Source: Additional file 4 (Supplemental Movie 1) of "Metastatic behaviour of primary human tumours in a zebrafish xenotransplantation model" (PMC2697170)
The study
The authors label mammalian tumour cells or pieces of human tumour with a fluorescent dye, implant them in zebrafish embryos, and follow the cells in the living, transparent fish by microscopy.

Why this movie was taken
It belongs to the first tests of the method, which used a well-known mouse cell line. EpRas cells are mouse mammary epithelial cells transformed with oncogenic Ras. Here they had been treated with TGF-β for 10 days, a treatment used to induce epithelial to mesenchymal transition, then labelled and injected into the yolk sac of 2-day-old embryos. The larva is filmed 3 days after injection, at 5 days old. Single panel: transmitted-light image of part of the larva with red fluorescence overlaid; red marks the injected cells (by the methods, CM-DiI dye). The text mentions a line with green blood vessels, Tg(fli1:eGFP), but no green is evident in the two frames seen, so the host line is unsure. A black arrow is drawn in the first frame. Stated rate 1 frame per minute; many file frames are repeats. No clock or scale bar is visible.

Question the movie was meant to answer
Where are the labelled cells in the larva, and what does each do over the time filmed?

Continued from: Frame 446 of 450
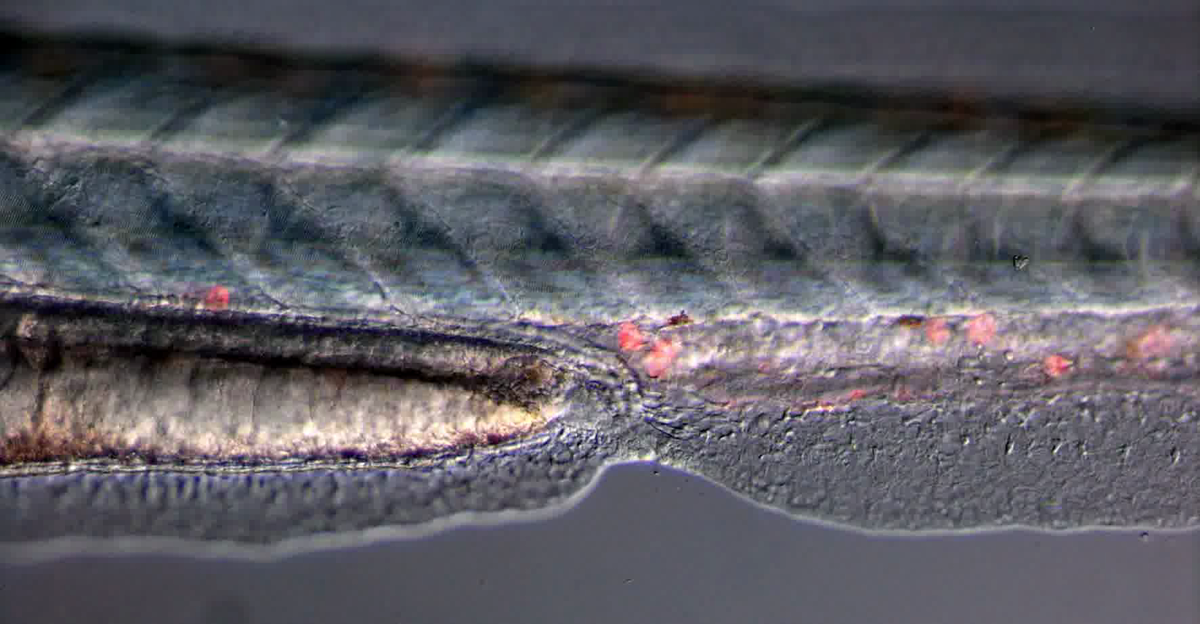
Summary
Three days after yolk injection, CM-DiI-labelled cells lie far from the yolk sac: one above the gut, a group behind the vent, and several in the ventral tail, where the caudal vein and blood-forming tissue lie in larvae of this age. Blood probably delivered them there, but the transport was not filmed. Most then hold their sites to frame 446, moving mainly with the larva and changing outline slightly.

Two vent-group cells move headward. One is replaced by a streak along the gut's upper margin by frame 181, gone by 230. A second advances stepwise from frame 61, clearly by 121, along the curved boundary behind the hindgut, leaves its neighbour by 290, lengthens by 301, and by 361 spreads at almost exactly the streak's site; it is gone by 410. Crawling, with venous flow aiding or ending it, fits best. At the ventral tail's lower margin, where a faint fleck was present from the start, bright forms appear by frame 230, resolve to one spot by 241, which edges headward from 301 and gives way to a streak by 421.

From frame 61, new recorded moments come every 30 file frames, so steps can be compared, but the time between them is ambiguous. The second cell's longest steps are two to three cell widths, perhaps 40 µm if a cell is about 15 µm wide. If recorded moments are one minute apart, that far exceeds zebrafish macrophages on the heart, about 2 µm per minute [PMC7604347], and even fast amoeboid cells in embryos, about 8.5 [PMC4328143], and would require flow-assisted rolling. If file frames are one minute apart, it is little over 1 µm per minute, ordinary crawling.

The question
The movie answers partly. Location is clear at the level of tissue: above the gut, behind the vent and along the ventral tail (frames 1 and 446). Behaviour is mixed. The cell above the gut, the main vent mass and the rear tail cells, including the arrowed one, mostly stay (compare 121, 241, 350 and 446). A vent-group cell makes repeated headward steps and changes shape (121, 241, 290, 301, 350, 361), then disappears (410). Identities across the larger jumps are inferred. The movie can't show whether cells are inside vessels, whether moving ones are tumour cells or dye-laden macrophages, or that TGF-β caused the motility, since no untreated cells are shown. In other zebrafish xenografts, DiI probably passes to host tissue and stays in dead cells [PMC10353338], so label alone doesn't prove a living tumour cell.

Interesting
Two labelled forms successively used the gut's upper margin and vanished from the same site (181–230 and 361–410). This could be where a crawling or rolling route meets faster venous flow, or where the path dives out of focus. I'm confident of the shared site, but not of its being a vein. Labelled endothelium, faster optical sectioning and stopping the heartbeat would test it.

A compact spot and thin streaks alternated along the tail's lower margin (230, 241, 421). This may be reversible stretching in the caudal vein, or fragmentation, new arrivals or motion blur. Confidence is low. A genetic membrane reporter in the tumour cells, filmed fast in three dimensions, would separate these.

Cells left the vent group while adjacent cells stayed. This could reflect uneven EMT, different attachment, or macrophages among tumour cells. I'm confident of the unequal behaviour, not its cause. Tumour-specific and macrophage reporters, with untreated EpRas controls and an EMT reporter, would test it.

